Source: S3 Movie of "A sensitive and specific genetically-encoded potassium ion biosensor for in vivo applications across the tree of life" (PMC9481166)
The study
The authors engineer GINKO2, a green fluorescent protein-based potassium ion (K+) sensor, and test it in purified form, cultured cells, bacteria, plants, flies and mice.

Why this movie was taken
It is part of the mouse test, during cortical spreading depolarization (CSD), an episode of neuronal depolarization in the cortex. Wild-type C57BL/6J male mice, 8 to 10 weeks old, were deeply anaesthetised. Purified GINKO2 protein was applied to the exposed somatosensory cortex 60 to 80 min before imaging, to report extracellular K+; the cells do not express it. CSD was induced with a drop of 1 M KCl on a separate frontal craniotomy, 3 mm from the imaging window. Green is GINKO2, which brightens when K+ rises and dims when pH falls. Single panel, two-photon microscopy (940 nm), about 70 µm deep. Acquisition was at 30 Hz; the time between movie frames is not stated and no clock is printed, nor is the moment of KCl application marked. Scale bar 100 µm.

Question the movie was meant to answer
Does GINKO2 fluorescence in the imaged cortex change during CSD, and if so how, where and when?

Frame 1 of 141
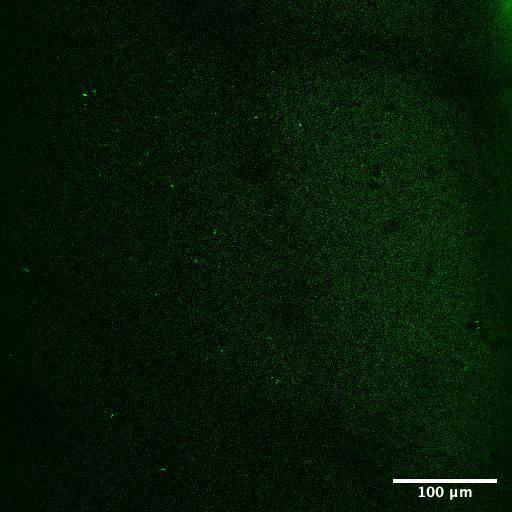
The extracellular fluid of superficial somatosensory cortex appears to be at rest here, with GINKO2 giving only a faint, diffuse signal and no bright front. About 70 µm down this is probably layer 1, mostly neurites and astrocyte processes with few cell bodies. The protein sits in the narrow spaces between them, too fine to resolve, so it reads as a haze. Small dark spots are probably cell bodies or vessel cross-sections that exclude it, and the broad dark strip at one edge may lie under a surface vessel. The haze is stronger on one side of the field, which more likely reflects uneven loading or depth than a K+ gradient. The scattered bright specks could be sensor aggregates or autofluorescent debris.

In healthy cortex, Na+/K+-ATPase and astrocytes hold extracellular K+ near 3 mM. The KCl drop 3 mm away should depolarize neurons there; the K+ and glutamate they release recruit their neighbours, and in other work this wave travels at 2–5 mm/min while K+ climbs to tens of millimolar. At that speed it would cross this roughly 0.5 mm field in about 6–15 s. The test is whether GINKO2 brightens as it passes, bearing in mind that acidification would dim the sensor. One frame cannot establish a stable baseline.

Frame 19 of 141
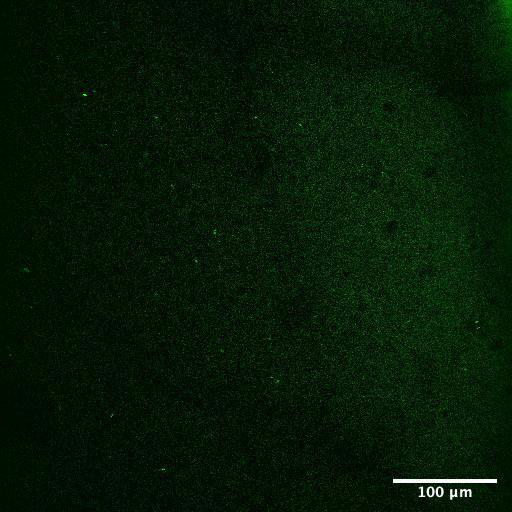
The cortex in view is still at rest. GINKO2 in the extracellular space keeps the same faint haze through frame 19, with no front and no brightening or dimming beyond frame-to-frame noise. Extracellular K+ is therefore steady as far as this sensor can show, and there is no sign of a pH drop large enough to dim it. Neurons here have probably not yet depolarized, with pumps and astrocytes still clearing the K+ they release, while any wave started at the frontal KCl site has yet to arrive.

The brighter and darker sides of the field also hold their pattern, which fits uneven sensor loading or depth better than a K+ gradient, since diffusion and uptake should flatten a gradient unless something sustains it. The larger dark spots stay in place, as expected of cell bodies or vessels that exclude the protein. These frames now provide the short baseline that the first one alone could not.

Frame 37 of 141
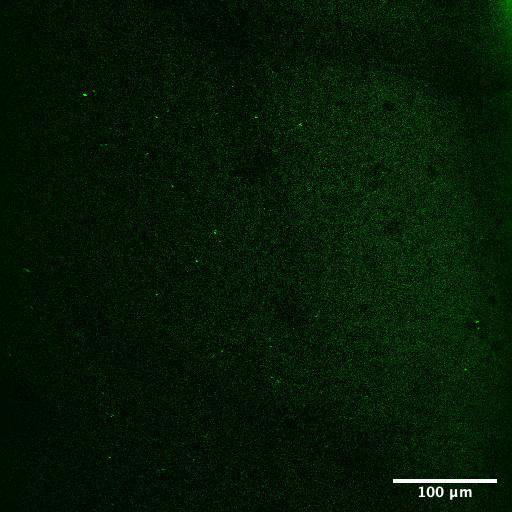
The cortex stays at rest through frame 37. GINKO2 keeps the same faint haze in the extracellular space, with no front entering from any side and no brightening or dimming beyond flicker between neighbouring frames. Neurons and astrocytes in view are therefore probably still holding K+ near its resting level, and any wave from the frontal KCl site has not reached them. Averaged over a patch of tissue the signal varies by only about 1%, which excludes a K+ surge; how small a drift would show depends on the sensor's calibration in tissue, which this movie does not give.

The cell bodies or vessels that exclude the sensor show no lasting enlargement. In other work, neurons swell and the extracellular space shrinks as spreading depolarization arrives, and there is no sign of that here. Some of these dark profiles sharpen and blur between frames, which probably reflects slight tissue motion from breathing or heartbeat shifting the focal plane.

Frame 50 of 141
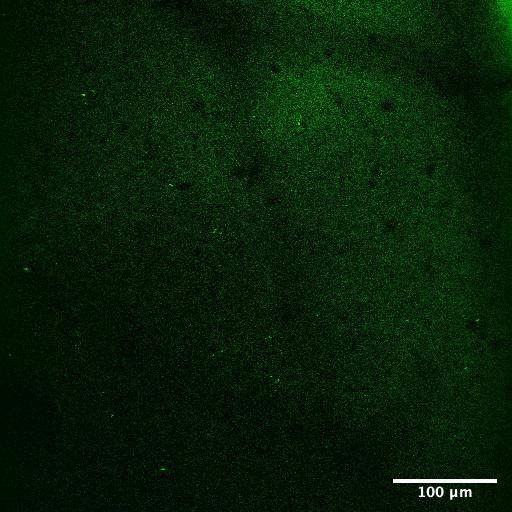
The spreading depolarization is now crossing this patch of cortex, and it came in on the less-loaded side. Extracellular GINKO2 holds its baseline through about frame 40, rises from frame 41 in the corner of the less-loaded side nearest the dark strip, and is about half as bright again there by frame 48. By frame 50 the raised zone spans most of the field beside the strip. The patch just inside the strip looks brightest partly because it holds more sensor. The far end of the field stays near baseline, so K+ appears to be rising locally behind a graded edge, and uneven loading cannot be the cause.

Underneath, neurons are probably depolarizing and releasing K+ faster than Na+/K+-ATPase and astrocytes can clear it. KCl diffusing 3 mm from the frontal site would take an hour or more, so a self-renewing wave is likelier. A brief alkaline shift, recorded with CSD in rat cortex (PMC5430878), could add to the brightening. Cell bodies or vessels look darker mainly because the fluid around them is brighter, so swelling cannot be inferred.

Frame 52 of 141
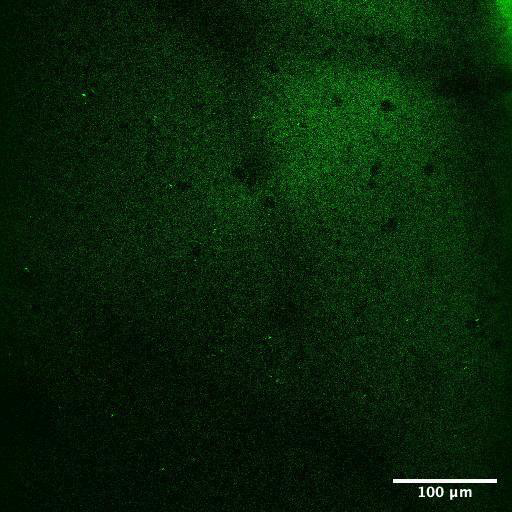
The spreading depolarization is advancing diagonally through the field. The graded edge of the GINKO2 signal moves roughly 50 µm in two frames, the patch just inside the dark strip brightens further, and the less-loaded side beyond the dark cluster is raised too, by about half its resting signal. Extracellular K+ in the patch is probably still climbing while newly reached tissue begins its rise. The far end of the field stays near baseline.

Neurons at the edge are probably being depolarized by K+ and glutamate from those behind, then adding their own K+, which would keep the front from fading as it moves. If it travels at the 2–5 mm/min known from other work, these two frames span about 0.6–1.5 s.

The corner reached first has just passed its peak. One flank of the patch looks dim, but a dark band lay there at rest, and the wave arrived on both sides of it in smooth sequence. Shading by an overlying vessel or sparse sensor therefore explains it better than delayed recruitment. Cell bodies or vessels stand out more sharply without clear enlargement.

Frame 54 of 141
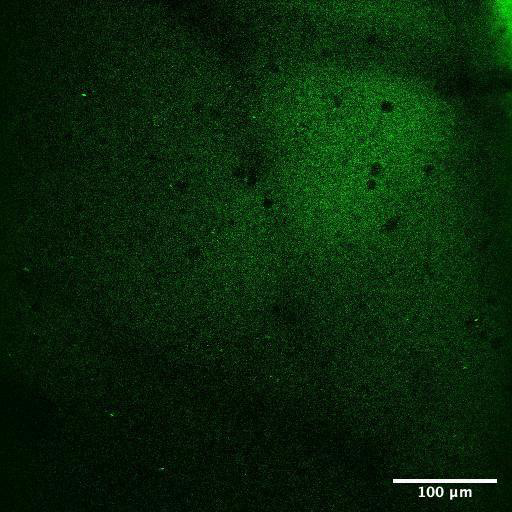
The spreading depolarization is still recruiting tissue. The zone of high GINKO2 signal extends deeper into the field, its graded edge advancing roughly 50 µm in two frames, as fast as over the previous interval. The flank of the patch nearest the field's edge also brightens, so extracellular K+ is probably still rising there while neurons ahead begin to lose theirs. A front that keeps its pace without fading fits regenerative K+ release better than passive spread from one source, though two intervals are a short test.

Beyond the dark cluster, on the less-loaded side, the brightening reaches farther as part of the same front, so the cluster has not blocked the wave. The farthest tissue, toward the near corner, remains near baseline.

Well behind the front, the corner recruited first is already dimming slightly, from about 55% above rest at frame 48 to about 49% at frame 54. K+ clearance or acid dimming the sensor may be starting there. Dark cell bodies or vessels, including a close pair, are better defined, probably through brighter surrounding fluid and slight focal shift rather than swelling.

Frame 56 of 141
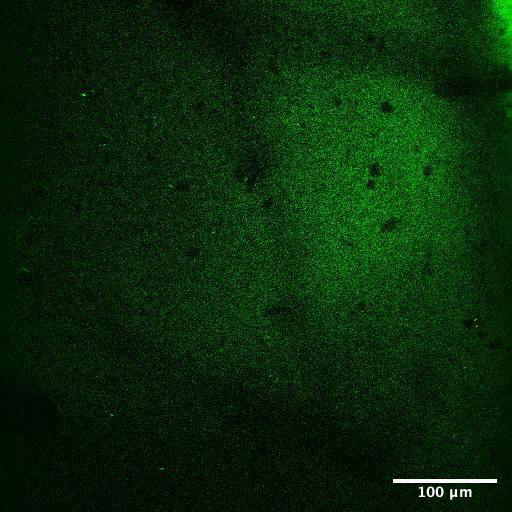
The spreading depolarization keeps recruiting tissue, and its high-K+ zone is now moving as well as growing. The graded edge of the GINKO2 signal advances roughly 50 µm in two frames, at the same pace as before, and the brightest tissue now lies deeper in the field, beyond the close pair of dark profiles. The weaker brightening past the dark cluster advances the same way, so a broad front is crossing, while the tissue toward the near corner stays near baseline. Neurons at the edge are probably now adding their own K+.

Behind it, tissue along the dark strip and in the first-reached part of the less-loaded side is a few per cent dimmer than at frame 54, more than the roughly 1% flicker seen at rest. K+ clearance by pumps and astrocytes, or acid dimming the sensor, could explain this early decline.

An elongated dark profile, probably a vessel or cell body, emerges as the surrounding fluid brightens. Other profiles blur or fade, which suggests a small focal shift, so swelling still cannot be judged.

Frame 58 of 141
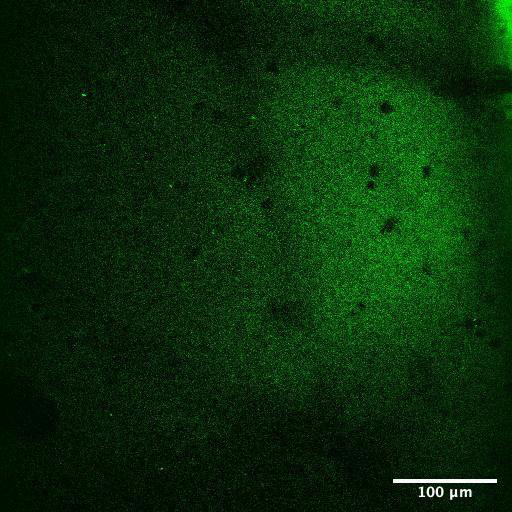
The spreading depolarization keeps recruiting tissue, and its brightest zone has moved past the elongated dark profile. The leading edge of the GINKO2 signal advances roughly 50 µm in two frames, at a similar pace, so neurons there are probably now releasing K+ in turn. On the less-loaded side the same slanted front is farther along, close to the field's far edge, and only the tissue toward the near corner stays near baseline.

Behind the front, the first-recruited tissue near the dark strip is modestly dimmer again, as is the less-loaded side past the cluster. The early dimming has therefore continued, and the signal increasingly resembles a travelling band. K+ clearance could contribute. But at the usual CSD speed only a few seconds have passed, whereas in other work K+ stays high for tens of seconds, so acid dimming of the sensor, or swelling that alters light scatter, may explain part of it. The dark profiles themselves show no clear enlargement.

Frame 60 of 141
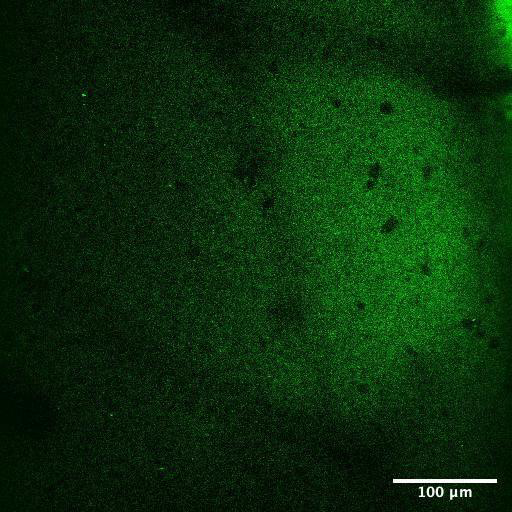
The spreading depolarization keeps recruiting tissue at much the same pace. The graded leading edge of the GINKO2 signal advances roughly 45–50 µm in two frames, and the brightest tissue now lies beyond the elongated dark profile. Small dark profiles, probably cell bodies or vessels, emerge near that edge as K+ rises in the fluid around them. The less-loaded side is now raised out to the field's far edge, and only the near corner is still close to baseline.

The first-recruited tissue by the dark strip dims further, and so does part of the less-loaded side past the cluster. Dimming roughly follows the order of brightening, which supports a travelling band rather than flicker. Neurons at the edge are probably releasing K+ while pumps and astrocytes begin recovery behind, but acid dimming of the sensor, or altered light scatter, could produce the same tail. Tissue around the close pair remains well above baseline, so any K+ clearance is incomplete.

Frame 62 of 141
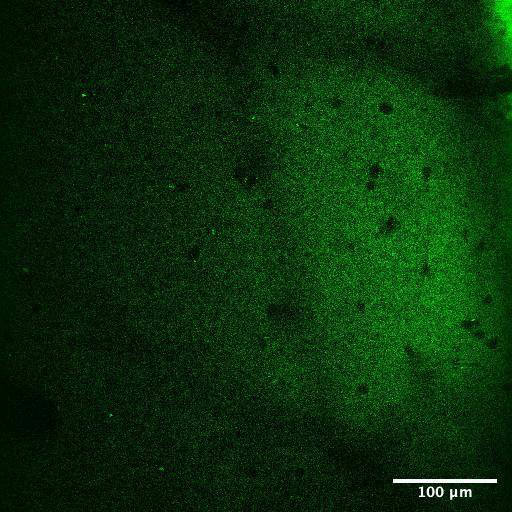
The spreading depolarization keeps recruiting tissue, with its high-K+ zone sliding on beyond the elongated dark profile. The GINKO2 edge advances roughly 45 µm in two frames, and brighter fluid now borders the row of dark profiles near the field's margin. Neurons there are probably now releasing K+. A narrow streak beside one small profile stays dim while tissue on both sides brightens, which fits shading by a vessel better than a gap in the wave.

The less-loaded side is fully recruited as well, at about half above its resting signal throughout. Behind the front, the first-recruited tissue and the tissue along the strip are slightly dimmer again but still well above baseline. That continues the ordered tail without separating K+ clearance from acidification.

Several bright specks that marked the tissue at rest have faded while dark profiles sharpen, and the tissue has slid sideways by about 2 µm since the wave arrived. A focal shift, not only brighter fluid, therefore explains some newly visible profiles. Tissue swelling or vascular changes could cause that shift.

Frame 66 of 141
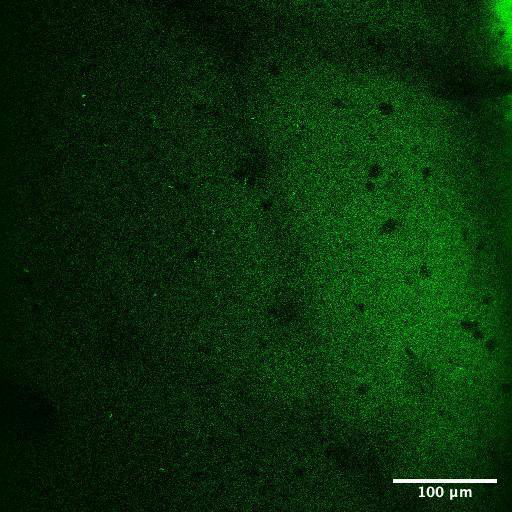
The spreading depolarization is recruiting the last tissue in view, toward the near corner, while the tissue it has already crossed keeps dimming. The graded GINKO2 edge moves past the row of dark profiles and on by about 80–90 µm over four frames, close to its earlier pace. Neurons in that formerly dim corner are probably now releasing K+.

The brightest zone is losing its peak: the tissue around and upstream of the row dims by frames 65–66, so the band becomes broader and flatter. That could mean K+ is starting to fall, or that acid is dimming the sensor while K+ stays high. The weaker signal at the new edge need not mean a fading wave. Across the tissue crossed so far, the size of the rise scales closely with the resting signal, and that corner was dim at baseline, so it probably just holds less sensor.

The dim streak persists with brighter tissue on both sides, strengthening the case for vessel shading over delayed recruitment. The dark profiles show no lasting enlargement.

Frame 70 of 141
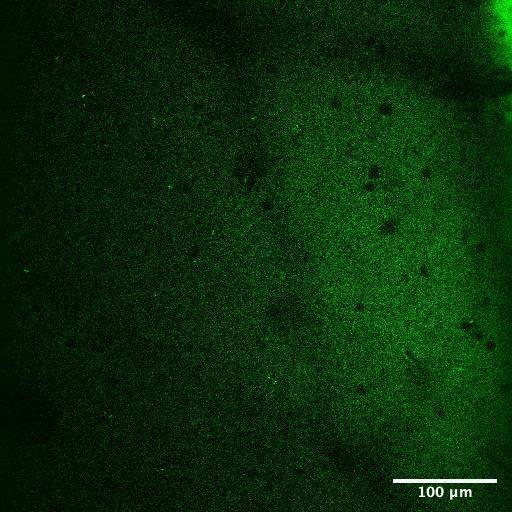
The cortex in view is passing from recruitment into early recovery. From frame 66 to 70 GINKO2 dims gradually around the close pair and the elongated dark profile, and more weakly on the less-loaded side beyond the dark cluster. The near corner, reached last, holds its signal. No distinct leading edge advances now, so the front has probably left the field there.

Arrival order does not explain all of this. By frame 70 the patch inside the dark strip has lost over 40% of its rise, while tissue on the less-loaded side recruited at about the same time has lost about a quarter. K+ clearance, pH or depth may differ between the two.

Bleaching is an unlikely main cause, because the signal held steady for about 40 baseline frames and now falls region by region. Na+/K+-ATPase and astrocytes are probably clearing K+. Taking 2–5 mm/min from other work, though, only about 6–15 s have passed since frame 50, early for full clearance, so lactic acid may be dimming the sensor too. The crossed tissue is still well above its resting level. The dark profiles keep their size, giving no sign of somatic swelling.

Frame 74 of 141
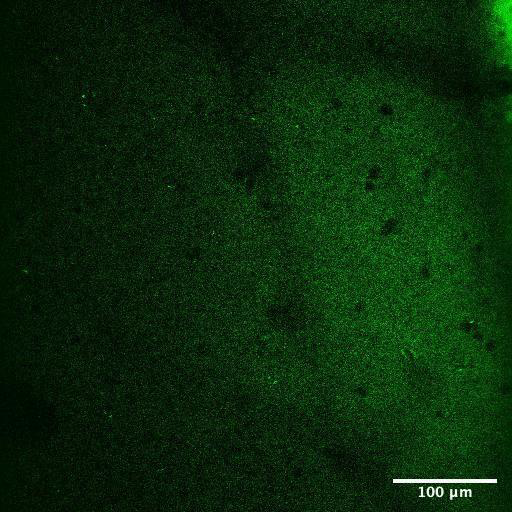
The recruited cortex continues its slow recovery, with no new front and no second rise. GINKO2 dims a little further around the close pair and the elongated dark profile. The tissue toward the near corner, reached last, now dims slightly too, so the decline has probably spread to all the strongly responding tissue. Each patch brightened within a few frames but has been dimming for many more. That asymmetry fits an abrupt, self-amplifying release of K+ followed by slower removal by Na+/K+-ATPase, astrocyte uptake and diffusion.

The sensor alone cannot say how much of this fall is K+ clearance and how much is acid dimming, since both lower its signal. The recruited tissue still outshines its own resting level, so K+ is probably still elevated there.

The elongated profile looks longer than at frame 70, but its neighbours keep their size, and other profiles sharpen and blur between frames, so a focal shift is likelier than swelling.

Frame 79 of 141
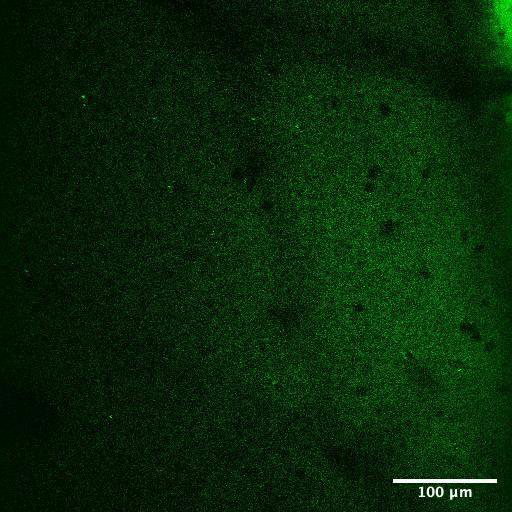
The recruited cortex is still recovering, and no second wave enters. From frame 74 to 79 GINKO2 falls steadily, from about 90% to 75% above rest around the elongated dark profile and from about 65% to 50% in the patch inside the dark strip, while tissue nearer the late-recruited corner keeps more of its signal. Recovery on this side still follows the order of recruitment, and the fall is far larger than the roughly 1% flicker seen at rest.

Neurons have probably stopped their massive K+ release, leaving Na+/K+-ATPase and astrocytes to restore the gradient, a slower, energy-costly job. Acid may also contribute: in rat cortex, the acidosis after CSD lasts about 40 s at half its amplitude (PMC5430878). A later fall below the resting signal would therefore point to pH, a K+ undershoot or lost sensor. No such undershoot is evident yet.

The elongated profile shortens again and the small ones come and go, which supports focal shift over swelling.

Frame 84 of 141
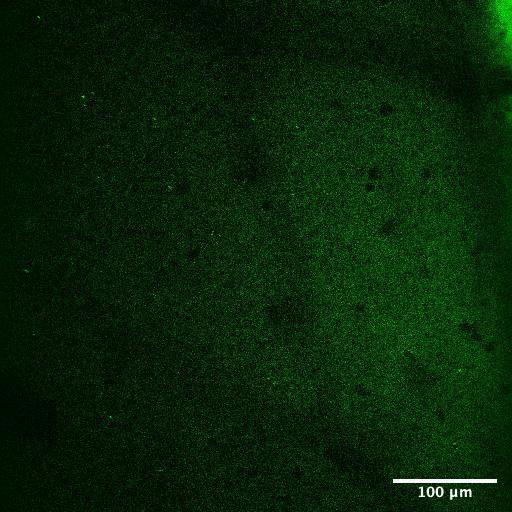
The recruited cortex is still recovering, with no second wave. Between frames 79 and 84 GINKO2 falls from about 75% to 55% above rest around the elongated dark profile. The order of recruitment is still legible on the better-loaded side: the patch inside the dark strip is down to about a third above rest, the close pair to about 40%, and the late-recruited corner only to about 60%. The less-loaded side falls more slowly, by a few per cent of its resting signal.

Neurons and astrocytes are probably still pumping K+ back in through Na+/K+-ATPase. From the wave speed assumed earlier, roughly 10–25 s have passed since frame 50, whereas extracellular K+ in other work often takes tens of seconds to normalise. Partial clearance is therefore plausible, and acid may be adding to the dimming. The remaining brightness of this side cannot all be read as raised K+, because it was also the better-loaded side at rest.

Dark profiles still sharpen and blur without lasting enlargement, so swelling remains unproven.

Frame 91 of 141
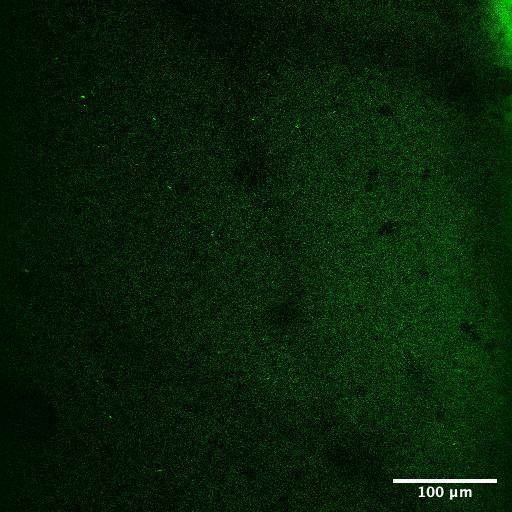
The recruited cortex is still moving toward its resting state, and no second wave enters. From frame 84 to 91 GINKO2 falls on both sides of the field: from about 55% to 35% above rest around the elongated dark profile, and from about 35% to 27% in the middle of the less-loaded side. The difference between the sides narrows, but a quarter to two fifths of a resting signal still remains in much of the tissue, so K+ is probably still raised.

No sharp edge crosses the tissue during this fall, yet a shallow gradient persists, with early-recruited tissue nearest rest and the near corner farthest from it. That fits pumps and astrocytes clearing each patch on its own slow course, started when the wave passed. On the wave speed assumed earlier, about 12–30 s have passed since frame 50, a plausible time for substantial clearance, though acid could still be lowering the signal.

Several small dark profiles stand out less by frame 91, probably because the fluid around them is dimmer, with focal shift adding to it, so their fading says nothing about cell volume.

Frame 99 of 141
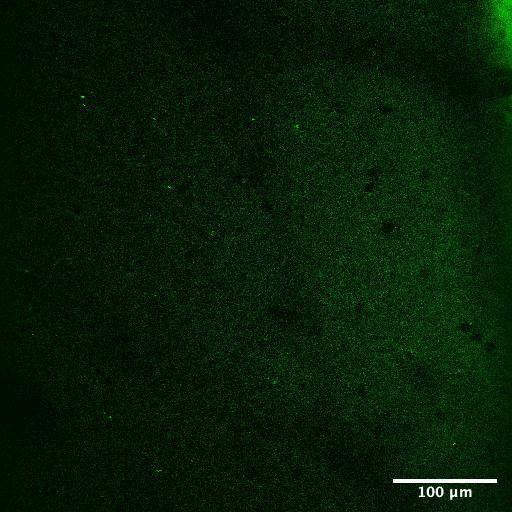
The recruited cortex is settling further toward rest, and no second wave enters. Between frames 91 and 99 GINKO2 falls everywhere, from about 35% to 16% above rest around the elongated dark profile and from about 44% to 25% in the near corner. Tissue along the dark strip and the corner recruited first are now within about 5% of rest, so the return to baseline is spreading through the field in roughly the order of the wave. Na+/K+-ATPase and astrocytes are probably clearing the last of the excess K+ in the tissue reached first.

The less-loaded side falls just as clearly, from about 27% to 14% above rest in its middle. It had a real rise to lose, so K+ clearance can account for this dimming, though acid could still add to it.

The row of dark profiles near the field's margin sharpens again and the elongated one looks rounder, without lasting enlargement, so focal shift remains likelier than swelling.

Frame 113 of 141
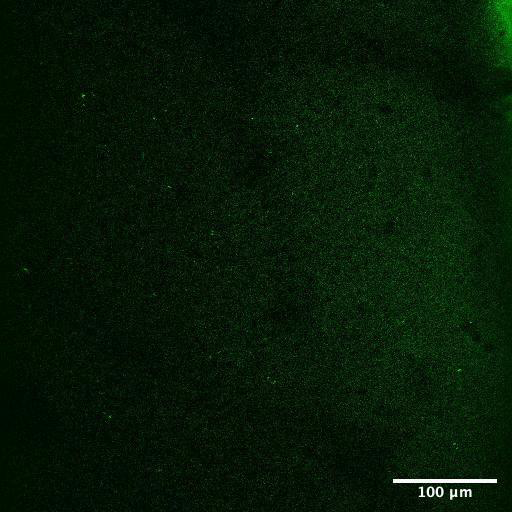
The recruited cortex is returning to its resting signal, and the tissue reached first has gone below it. No second wave enters. From frame 99 to 113 GINKO2 falls from about 16% to 2% above rest around the elongated dark profile, while the first-recruited corner, the tissue across the dark strip and the patch inside it drop about 4–7% below rest. The crossing of the baseline moves through the field in roughly the order of the wave. On the assumed wave speed, about 19–46 s have passed since frame 50, within the recovery time known from other work, so Na+/K+-ATPase and astrocytes have probably removed most of the excess K+.

The dip below rest cannot be a leftover of raised K+. Pumps overshooting could pull K+ under its resting level, as reported after brief chemical ischemia in mouse cortical slices (PMC9102782), or lingering acid could dim the sensor. Bleaching at the slow rate seen at rest is too weak, but sensor loss or the shifted focal plane could add.

The bright corner beyond the strip is the exception, still more than half above its own resting level. Dark profiles still blur and sharpen, which says nothing about cell volume.

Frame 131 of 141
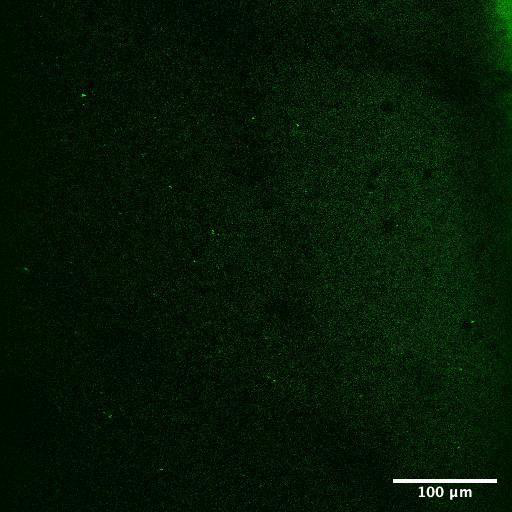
The recruited cortex is approaching a plateau, and it lies below the original resting level. From frame 113 to 131 GINKO2 slips from near rest to about 8–10% below it across much of the better-loaded side, and to about 3–7% below on the less-loaded side, with the fall slowing. No second wave enters, which fits a single CSD here so far; neurons may still be refractory, as they are for minutes after CSD in other work.

On the assumed wave speed, about 24–59 s have passed since frame 50, so Na+/K+-ATPase and astrocytes have probably removed the bulk of the excess K+. The undershoot could mean that pumping has carried K+ below rest, or that lactic acid is dimming the sensor and could even hide a small remaining rise. The slow drift seen at rest would account for only about 1–2%, so ordinary bleaching is not enough, though sensor loss or a changed focal plane could contribute.

The bright corner beyond the strip keeps falling but is still well above its own rest. The dark profiles still come and go with focus and give no sign of lasting swelling.

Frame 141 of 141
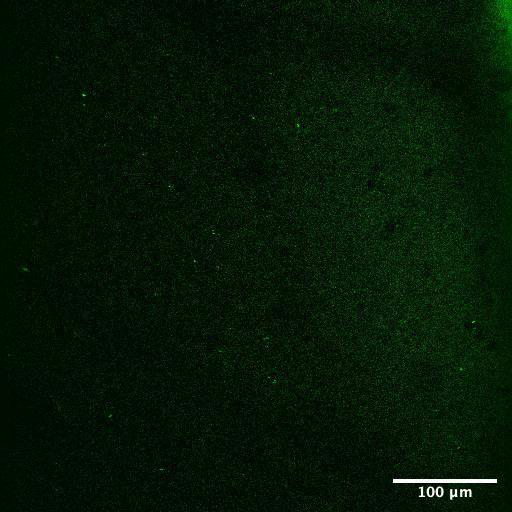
The cortex in view ends close to a plateau, slightly below where it began. At the last frame GINKO2 lies about 5–11% under its resting level over most of both sides, still drifting down very slowly, and no second wave enters. On the assumed wave speed, about 27–66 s have passed since frame 50, so Na+/K+-ATPase and astrocytes have probably cleared most of the excess K+. A K+ undershoot, lingering acid, sensor loss or a changed focal plane could each explain the deficit. Only the bright corner and a little tissue beside it remain above rest.

Over the whole movie, GINKO2 did respond: a single band of brightening crossed the entire field, from the less-loaded corner near the dark strip at about frame 41 to the near corner at about frames 64–67, then faded over many more frames. That fits neurons recruiting one another through rapid K+ release, followed by slower clearance. The less-loaded side looked weak mainly because it held less sensor; its rise was in proportion to its resting signal.

